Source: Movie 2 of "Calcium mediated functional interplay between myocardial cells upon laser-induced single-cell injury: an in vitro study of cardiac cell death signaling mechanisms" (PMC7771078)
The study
The authors use a pulsed UV laser (355 nm) to kill single chosen cells in cultures from embryonic rat hearts, and film calcium in the cells around them. They compare mixed cultures with cultures enriched in or depleted of heart muscle cells (myocytes).

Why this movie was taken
It shows a mixed culture, in a region chosen so that the central target cell, a myocyte according to the caption, is surrounded by many non-myocytes, which the paper calls fibroblasts for simplicity. All cells are loaded with the dye Fluo-4AM (green, brighter when intracellular calcium rises). The caption says a red circle marks the target. Single confocal view, 20x objective. Ablation is at t = 0; the clock runs from -01:37 to 03:01, probably minutes:seconds although labelled "s", which would mean about 0.9 s per frame. Scale bar 100 µm.

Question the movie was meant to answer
Does calcium in the surrounding non-myocytes change after one cell is killed, and if so where, when and for how long?

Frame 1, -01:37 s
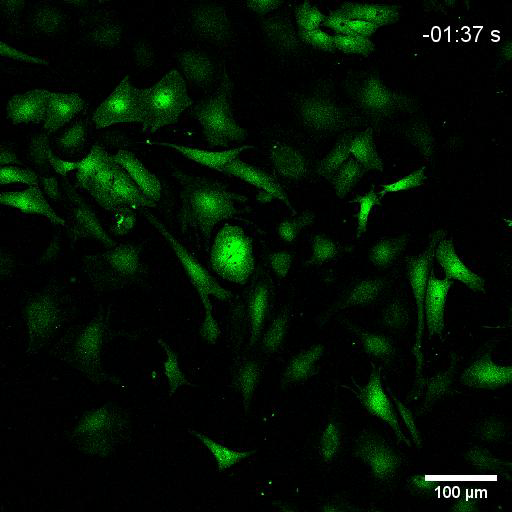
This culture from embryonic rat heart mixes two cell types that use calcium differently. In myocytes, each action potential admits calcium through L-type channels, ryanodine receptors release more from the sarcoplasmic reticulum to drive contraction, and pumps then clear it. The non-myocytes, mostly fibroblast-like, do not beat; in such cells calcium typically rises when receptors, such as those for ATP, trigger IP3-mediated store release. Killing one cell tests whether its neighbours detect the death, perhaps through spilled contents such as ATP or through gap junctions. Many cells here are separated by apparently bare gaps, so a response that crosses them would favour a diffusing signal, although thin processes could go unseen.

The culture is now at its pre-injury baseline. Spindle-shaped, stellate and flat spread cells hold mostly dim to moderate Fluo-4 signal, with no ring or gradient of raised calcium around the centre. The large, compact, brightest cell near the centre, about 60 by 80 µm, is probably the target myocyte, though no circle marks it yet. Its brightness could mean high calcium, but also greater thickness or dye loading, as could the bright, probably nuclear centres of some flat cells. Fluo-4 is not ratiometric, so each cell must be judged against its own baseline, and one frame cannot show beating.

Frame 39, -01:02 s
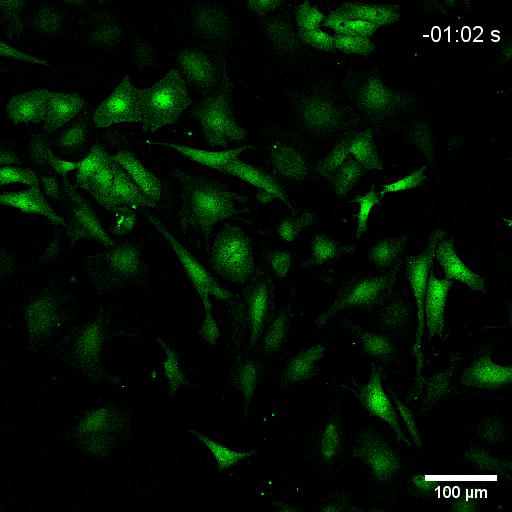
The central cell is cycling its calcium before any injury, which supports its being a beating myocyte. Its Fluo-4 signal switches repeatedly between high, intermediate and low levels while its outline barely changes, and it is now low, so the earlier brightness was largely a calcium transient rather than just thickness or dye loading. Spontaneous action potentials triggering sarcoplasmic reticulum release, followed by reuptake, would explain this. At about 0.9 s per frame, though, the sampling is too coarse to give a beat rate or transient shape.

The nearest non-myocytes do not follow these swings, so the myocyte's calcium cycles do not visibly spread to them; weak electrical coupling remains possible. Some non-myocytes show slower activity of their own: a spindle-shaped cell to the right of and below the myocyte brightens progressively over roughly 20 s, and a flat cell in the upper left also ends brighter. Spontaneous IP3-driven release or calcium entry could cause this. The non-myocyte baseline is therefore not silent, and an injury response must stand out in timing or spatial pattern.

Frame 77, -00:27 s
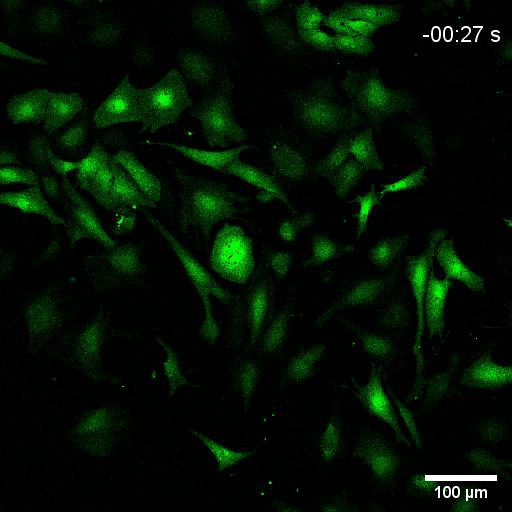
The myocyte is still cycling calcium before the injury. Its Fluo-4 signal is high near -00:50, low by -00:39, high near -00:32, lower at -00:28, and high again now, consistent with repeated sarcoplasmic reticulum release and reuptake. The dip between the two late highs shows they are separate events. A cell at the lower right edge also switches on and off: it holds high calcium for about 5 s from -00:51 and about 3 s from -00:39, when the central cell is dim, and is dim at -00:32 when that cell is bright. It is probably a second myocyte with its own pacemaking, not electrically locked to the first, though its plateaus are long for single beats.

Non-myocytes continue slower, unsynchronised activity. The spindle-shaped cell that brightened earlier peaks near -00:55 and then fades, and a flat cell beside it rises around -00:44 and then falls, as expected if pumps clear a temporary release or influx. Two flat cells farther up have brightened modestly and a long cell at the right has climbed steadily since the start, while a flat cell above the myocyte has dimmed. Without a front spreading from the myocyte, these look like local, cell-by-cell events and set the background for judging any injury response.

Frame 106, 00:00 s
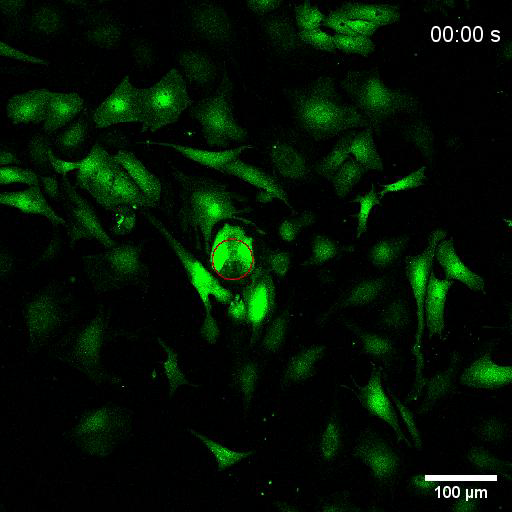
The laser has ruptured the target myocyte, and the nearest non-myocytes already respond. Until then the myocyte kept cycling: low at -00:22 and -00:17, high at -00:14, lower, then high again at -00:04. Just before the rupture shows, more of it is at maximal Fluo-4 brightness than in any earlier peak while its neighbours are unchanged, so its own calcium rises first, either as a beat or from the laser's first damage. Its flanks are now very bright while a wedge through its lower part has gone dark, as expected if extracellular calcium floods in through torn membrane while cytosol and dye escape at the wound.

The spindle cell and the elongated cell below the myocyte brighten strongly, and the flat cell above does so weakly, mainly on its wound-facing side. A small bright patch below the wound may be another cell or expelled cytoplasm. More distant cells, and a small cell just right of the myocyte, show no clear rise, so the response is local. It looks stronger on the lower side, though a frame scanned from top to bottom would record those cells slightly later. In the spindle cell it is strongest nearest the wound. Rapidly released ATP probably contributes, but mechanical shock, direct laser damage or junctional transfer could also act this fast.

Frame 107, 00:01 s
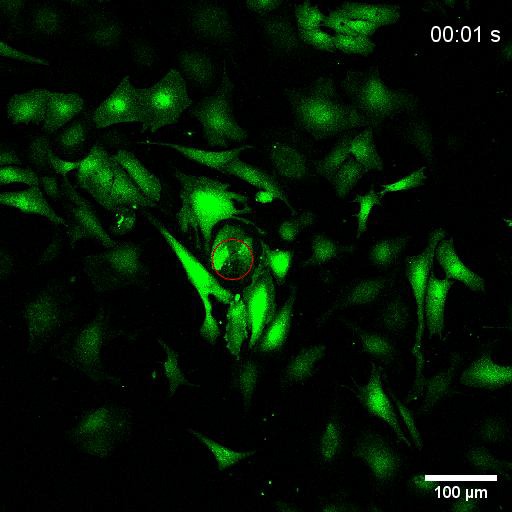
The death signal has now reached a ring of neighbours, and non-myocytes on several sides of the myocyte raise their calcium within about a second. The flat cell above goes from a weak to a very strong Fluo-4 signal. The small cell to the right, silent before, also lights up, as do a small cell beyond the flat one and an elongated cell about 115 µm below and to the right. In the spindle cell, calcium now fills the arms far from the wound, probably by regenerative IP3-driven release. The patch below the wound now shows a cell-shaped outline, so it is probably a responding cell rather than spilled cytoplasm.

The myocyte has lost most of its brightness except on one flank, as dye and cytosol escape. Responses across apparent gaps favour a diffusing signal such as ATP, perhaps helped by a burst of outflow. A cell to the upper right, nearer than some responders, stays unchanged, so sensitivity or exposure differs. The earlier one-sidedness was probably partly timing.

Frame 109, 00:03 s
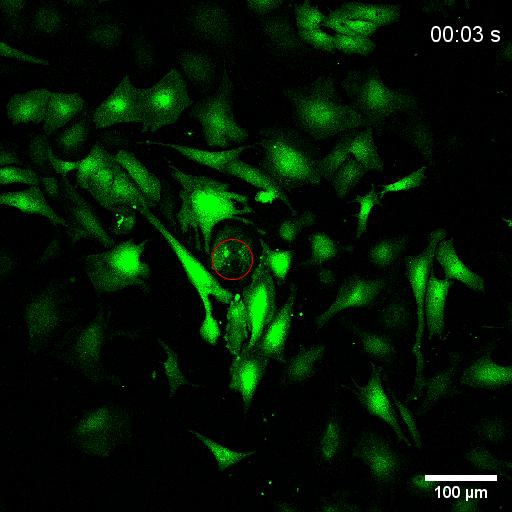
The calcium response is spreading outward as a second ring of non-myocytes joins the first. The flat cell to the upper right (about 160 µm from the target) and the cell below the first cluster (about 160 µm) begin to brighten at 00:02 and are much brighter by 00:03. The flat cell to the left (about 145 µm) stays dim at 00:02 and then jumps, while an elongated cell to the right (about 180 µm) and a smaller one nearer in also rise. The inner ring stays high, and calcium has now strengthened in the spindle cell's far foot.

Recruitment across apparent gaps strengthens the case for an extracellular signal, probably ATP, acting through IP3-mediated release. It also makes direct laser damage unlikely for these later cells. Arrival does not strictly follow distance, and a small cell only about 90 µm to the upper right remains unchanged, so receptor levels or latency probably differ. Cells beyond about 200 µm show no clear rise.

The myocyte's last bright flank has faded to a dim haze over a granular remnant, consistent with loss of most, though not yet all, of its cytosolic dye.

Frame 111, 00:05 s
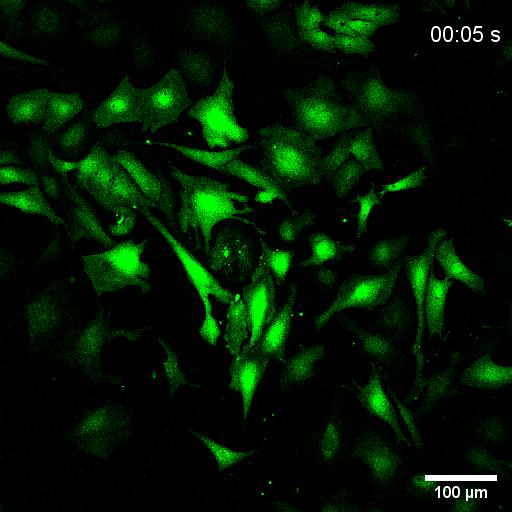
The death signal is still travelling outward, but its front seems to be slowing. A flat cell about 195 µm above the myocyte's remnant was dim at 00:03; its body brightens at 00:04, and calcium fills its far tip by 00:05. The elongated cell to the right and the smaller cell between it and the target go from weak to strong responses, with signal reaching their processes. In the left flat cell the rise spreads from the bright region into the rest of the cytoplasm, as expected if IP3-driven release propagates through each cell.

Responses reached about 115 µm by 1 s but only about 195 µm by 4 s, which fits a single burst of diffusing signal, probably ATP, thinning with distance. Amplification by responders' own ATP release remains possible. Slight rises at roughly 230-240 µm, in a flat cell to the upper right and a process to the lower left, may mark the leading edge. Response strength also varies: two touching elongated cells about 115-145 µm above the target begin only a weak rise, and the small cell about 90 µm to the upper right still does not respond.

The inner ring mostly stays high, although the first upper-right responder has begun to dim, probably as pumps clear calcium.

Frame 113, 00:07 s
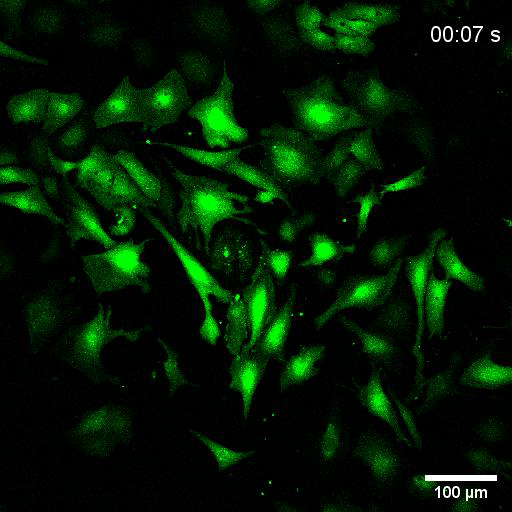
The death signal is recruiting a third, more distant set of non-myocytes, while the nearest responders begin to recover. A cell about 190 µm below and to the right, and an elongated one about 205 µm to the left, rise at 00:06 and strengthen by 00:07. The flat cell about 230 µm to the upper right now becomes very bright, and calcium fills the body of the lower-left cell at a similar distance. The slight rises noted earlier in these last two cells were therefore genuine leading-edge responses.

No cell beyond about 245 µm has begun a clear rise since 00:05; the signal is mainly filling in cells within its existing reach. This fits a spreading burst, probably of ATP, that is becoming diluted, with distant cells needing longer to build up enough IP3 for store release.

A different class of response appears in cells that were already bright at rest. The two elongated cells above the target and the dense patch about 170 µm to the upper left gain only about 15-25%, so they sense the signal but respond weakly. The flat cell above the remnant and the small cell to its right have dimmed modestly, as expected if pumps are clearing calcium. The small cell about 90 µm to the upper right remains silent.

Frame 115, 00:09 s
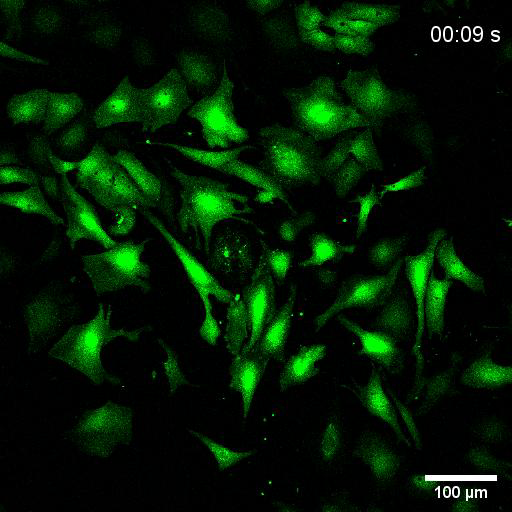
The death signal is still recruiting non-myocytes, now reaching about 300 µm. A cell about 235 µm below and to the right of the remnant goes from weak to very strong by 00:09. The lower-left cell at a similar distance and the elongated left cell fill with calcium from their centres to their edges. Beyond them, a flat cell at the lower left, another at the upper right (both near 300 µm) and one above (about 260 µm) begin modest rises.

With leading-edge rises near 240 µm at 00:05, the advance averages roughly 15 µm/s but comes in steps, as expected when cells are scattered and each has its own latency. Reach still grows more slowly than time, as expected for diffusion, but it is far for free ATP alone: waves from a single injured cell stopped near 200 µm in cultured astrocytes (PMC5640625) and endothelium (PMC13738708, preprint). A large excess over receptor threshold could explain it; so could fluid movement or ATP re-release by responders.

The weak rise in the dense upper-left patch has levelled off within about 4 s of starting. The small cell right of the remnant keeps dimming, probably through calcium clearance. The upper-right small cell stays unresponsive.

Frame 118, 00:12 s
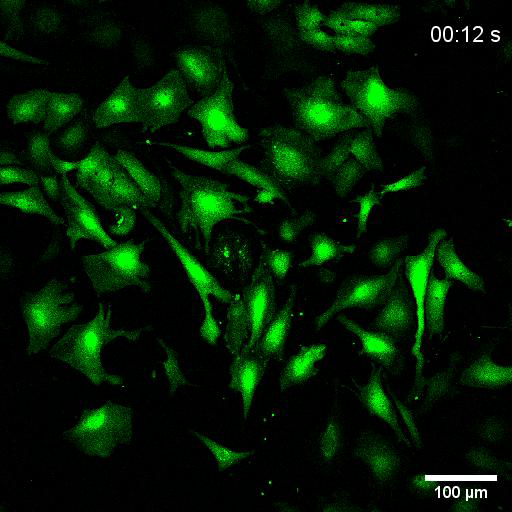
The death signal is now mainly raising calcium in a far ring of non-myocytes that earlier showed little response, rather than pushing its outer limit outward. The flat cells near 300 µm at the upper right and lower left go from modest to strong Fluo-4 signals, the former within about 2 s, and the one about 260 µm above also strengthens. A flat cell about 270 µm to the left, dim at 00:09, lights up by 00:11. To the right, at a similar distance, an elongated cell brightens and its signal fills its lower process. Two small cells at the far left rise slightly.

This late, steep rise fits diluted ATP slowly building IP3 until store release becomes regenerative. The left cell's lag behind some cells at 300 µm suggests uneven sensitivity or exposure. The dense, bright-at-rest cells at the upper left, closer than most of these responders, show only small rises of about 5-25% that are already fading, so the signal passes them without triggering a full response.

Some inner responders fade a little, probably as pumps clear calcium, but most remain elevated.

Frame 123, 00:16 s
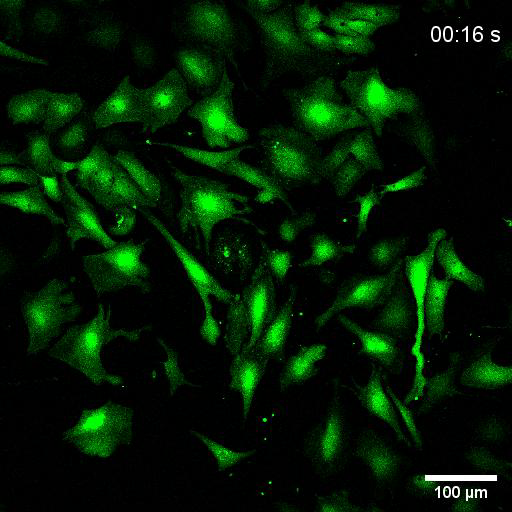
The death signal is again reaching farther out, with first responses about 310-340 µm from the remnant. Two broad flat cells above rise from faint to moderate Fluo-4 signal between 00:13 and 00:16. A cell about 300 µm below and to the right rises over about 3 s, its dim centre becoming its brightest part, probably as calcium enters the nucleus. Weaker rises at about 345 µm to the lower right and 375-395 µm at the lower edge may mark the new leading edge.

In the elongated cell on the right, calcium keeps moving down the lower process and fills its foot by 00:15-00:16, as expected for regenerative release within the cell. A small cell about 270 µm to the left lights up within about two seconds, whereas nearer dense cells at the upper left gave only weak rises that have now faded, so unequal sensitivity or exposure persists.

The slow, weak outer responses fit a diluting signal, probably ATP, though relay remains possible. Most inner cells have not recovered, but a few, such as the small cells right of and beyond the remnant, are already fading, and the weak cell just below it has lost most of its rise.

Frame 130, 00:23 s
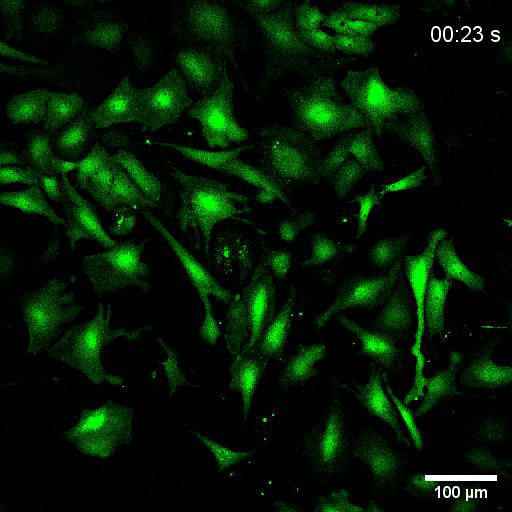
The death signal is now mostly strengthening responses in non-myocytes at its outer limit, about 310-395 µm from the remnant. The cell about 345 µm to the lower right goes from faint to clearly bright over several seconds and calcium fills its upper process, while the thin spindle cell beside it also strengthens. These gradual rises fit weak receptor stimulation, probably by dilute ATP. The cell at the lower edge, near 395 µm, also brightens, so the weak leading-edge rises at both sites were genuine. A curved cell at the upper right and a flat cell about 365 µm to the upper left join them. A rounder upper-left cell at only about 285 µm also responds, so part of that lagging sector was delayed rather than unresponsive.

No clear first response appears beyond the distance reached at 00:16, so the front has nearly stopped, as expected once a spreading signal falls below threshold, though the imaged field ends just beyond the lower-edge cell. The small left cell that lit up last interval is already dimming, and so are the two broad flat cells above, probably through rapid calcium clearance, yet most inner responders remain elevated.

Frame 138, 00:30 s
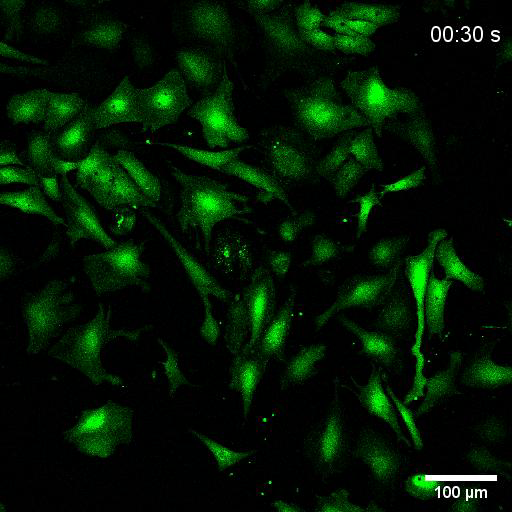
The tissue is shifting from recruitment to recovery, as non-myocytes begin clearing calcium faster than they release it. The spindle cell and the small cell right of the remnant lose much of their Fluo-4 rise over about 7 s, and the flat cell to the left begins to fade. This fits falling ATP and IP3, with pumps refilling stores and exporting calcium, though receptor desensitisation could contribute. Dye bleaching contributes little, because unresponsive cells hold their brightness. Recovery does not simply run from the centre outward. A broad flat cell above and the curved upper-right cell, both late responders, are already dimmer, while the elongated right cell and several inner cells stay bright, though they sit at the top of the display range, which hides any early decline. Weak stimulation may therefore give short responses, with each cell's clearance setting the duration.

Recruitment has nearly stalled: a cell at the lower edge, about 370 µm away, and one at the far left brighten modestly, and the rounder upper-left cell strengthens.

The probable second myocyte at the lower right, about 430 µm away, flashes at 00:24, is low by 00:26 and is high again at 00:30. It had been silent for about 33 s, but that pause began before the injury and resembles an earlier one, so the death had no clear effect on its cycling.

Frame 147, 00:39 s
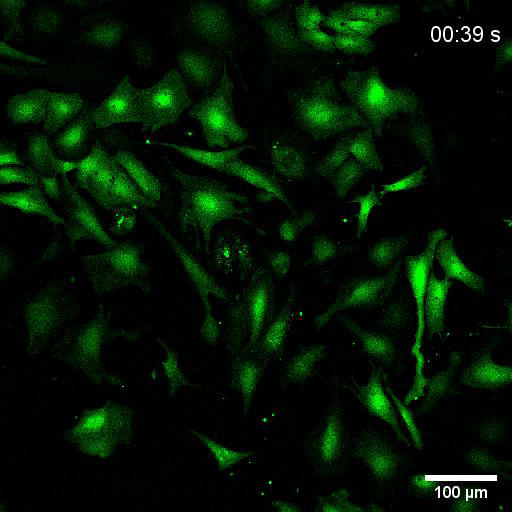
The responding non-myocytes are now mainly recovering, with clearance outpacing calcium release. The left flat cell, the two flat cells farther to the lower left (about 240 and 290 µm away) and the inner cells below the remnant fade gradually. The flat cell about 160 µm to the upper right dims until only a faint ring surrounds its probable nucleus. Falling IP3, with SERCA refilling the stores and plasma-membrane pumps exporting calcium, would explain this slow decay. Bleaching would dim all cells, yet unresponsive cells hold their Fluo-4 brightness. The elongated right cell and the flat cells near 300 µm at the upper right and lower left also stay bright, although the first two sit at the display limit. These persistent late responders weaken the earlier idea that weak, distant stimulation gives short responses.

A cell at the far upper-right edge, roughly 495 µm away, brightens. Its lone rise could be spontaneous, since the same cell was also brighter at the start of the movie. The probable second myocyte holds high calcium for about 8 s and then drops, a plateau like one before the injury and longer than a single ordinary beat, so it may be firing a fast run of beats that the sampling merges. The target remains a granular shell, with no regained cytosolic signal to suggest survival.

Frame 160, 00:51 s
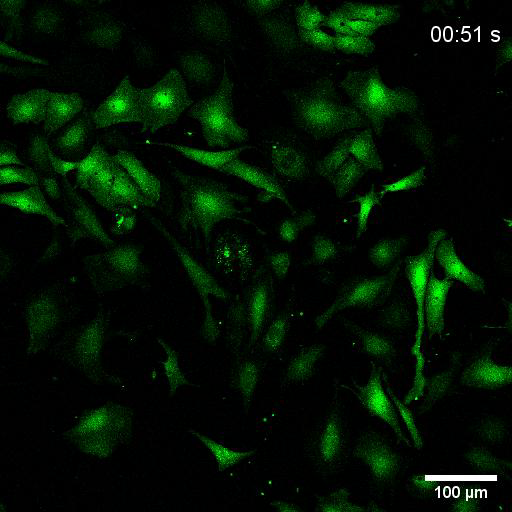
Calcium clearance continues, with no clear new responders. The fade over about 12 s is smooth, as expected if ATP and IP3 are falling while SERCA refills the stores and plasma-membrane pumps export calcium. It is clearest in the flat cells to the left and lower left, the elongated left cell, the spindle cell's far foot, the cells below the remnant and the late-responding flat cells above.

In two cells below the remnant, the once-bright centre fades until a brighter rim surrounds a dimmer, probably nuclear, core. Nuclear calcium probably drains through nuclear pores as the cytosol clears, leaving dye near or inside perinuclear organelles relatively prominent.

The flat cell near 300 µm at the lower left now fades too, so its earlier persistence was partly a delayed recovery. Its upper-right counterpart starts to fade and the elongated right cell stays near the display limit, so clearance or continuing calcium entry differs between cells. The unresponsive cells do not dim, so bleaching cannot explain the decline. The target's granular remnant does not regain cytosolic signal.

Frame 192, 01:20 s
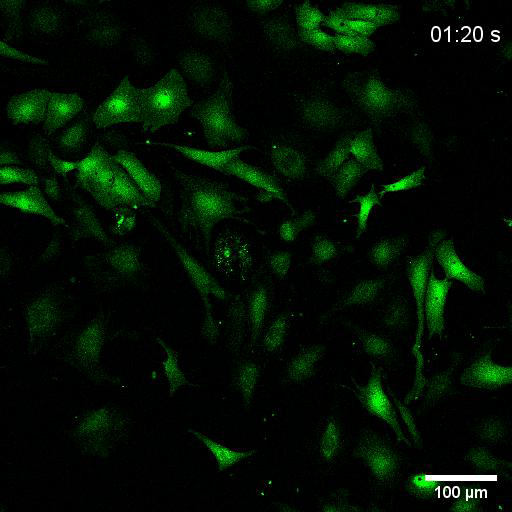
The most persistent responders are now recovering too, so their earlier resistance was mainly a delay rather than a permanent calcium overload. The flat cell near 300 µm at the upper right fades steadily until its processes are faint, and the elongated right cell follows, losing signal along its body and lower process. The lower-left flat cell and the broad flat cell above are now dim. Pumps are probably winning as IP3 production or calcium entry wanes at different times in each cell.

Bleaching or dye loss cannot explain this well: the two cells touching the elongated one hold their brightness, as do the compact cell clusters and the small unresponsive cell near the remnant. Inner responders change less, suggesting they are approaching baseline.

The probable second myocyte at the lower right is high at 01:06, lower at 01:10 and high again by 01:16, so it probably still cycles calcium. The target shows no recovery.

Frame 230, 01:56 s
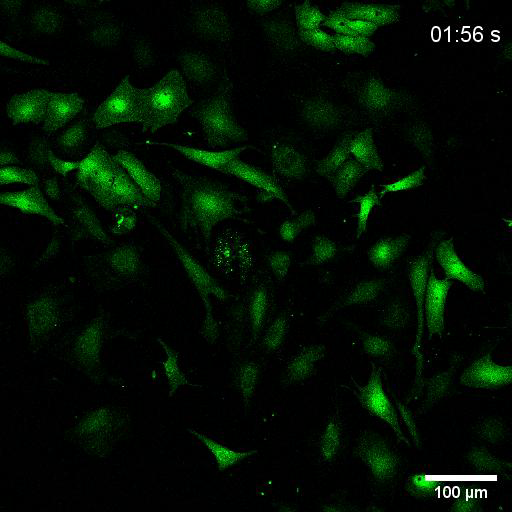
The non-myocyte layer has largely returned to quiet, and slow, cell-by-cell calcium activity like that seen before injury is reappearing. The elongated right cell, the slowest to recover, keeps fading until its lower process is barely visible, and ends dimmer than it was before the injury, as expected if pumps continue to clear calcium after release or entry has stopped. Most other responders change little, so they are probably near a new resting level.

Two cells do the opposite. One flat cell about 210 µm to the right of the remnant climbs gradually from about 01:23, faster after 01:38, to more than twice its resting Fluo-4 signal by 01:56, mainly at its probably nuclear centre. It showed no clear rise to the wound itself. The flat cell just above the remnant, an early responder, also has a modest second rise that peaks near 01:39 and largely subsides. The two are not synchronous and no front leaves the wound, so they are probably spontaneous release or calcium entry, like the slow pre-injury rises. A delayed or repeated response to residual ATP remains possible, especially beside the remnant.

The probable second myocyte at the lower right stays high until about 01:29, a plateau of about 14 s, is low until 01:52 and is high again from 01:53, so it apparently still cycles. The target remains a granular shell.

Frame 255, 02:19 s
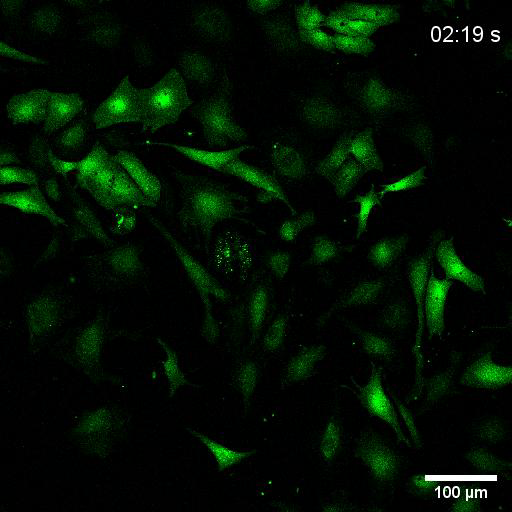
The non-myocyte layer stays near its new resting level, and the one flat cell that had become active about 210 µm to the right of the remnant passes the peak of its own calcium transient. Its Fluo-4 signal is strongest, mainly at the probably nuclear centre, near 02:05, then falls through 02:19 without yet reaching rest. With a rise that began near 01:23, the event has already lasted almost a minute. It is slow and roughly symmetrical, unlike the near-instant rise of the wound responses, and fits a gradual release or influx that SERCA and plasma-membrane pumps then overtake. Its neighbours never join, so it did not start a second wave. That favours spontaneous activity, though residual ATP cannot be excluded.

The elongated right cell no longer changes, so its long recovery is probably finished.

The probable second myocyte at the lower right drops from high at 01:57 to low by 01:59 and stays low in every frame through 02:19. Its cycling has therefore paused at this time resolution. A similar silence occurred before the injury, so the pause need not reflect damage. The target remains a granular shell.

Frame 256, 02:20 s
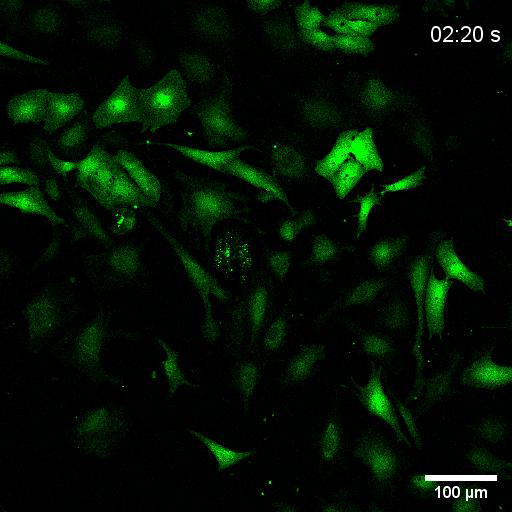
A compact group of three or four touching cells, about 220 µm to the upper right of the remnant, fires a calcium transient together. All go from dim to very bright Fluo-4 signal within about one second, edge to edge, with no visible lag between them. This favours coupled myocytes: an action potential crossing gap junctions would open L-type channels and trigger sarcoplasmic reticulum release in every cell almost at once. An IP3-driven wave would be expected to pass more slowly from cell to cell, although one frame interval cannot show the order, and coupled non-myocytes remain possible.

The same group did not respond when the wound signal passed, although flat non-myocytes on either side of it lit up. That silence also suggests a different cell type, or cells without the relevant receptors. The present event is probably spontaneous rather than a late wound response. It comes 140 s after the target died, no front precedes it, and the stellate cell just below and the surrounding non-myocytes stay unchanged. This confinement suggests that the group is not strongly coupled to those neighbours. The target remains a granular shell.

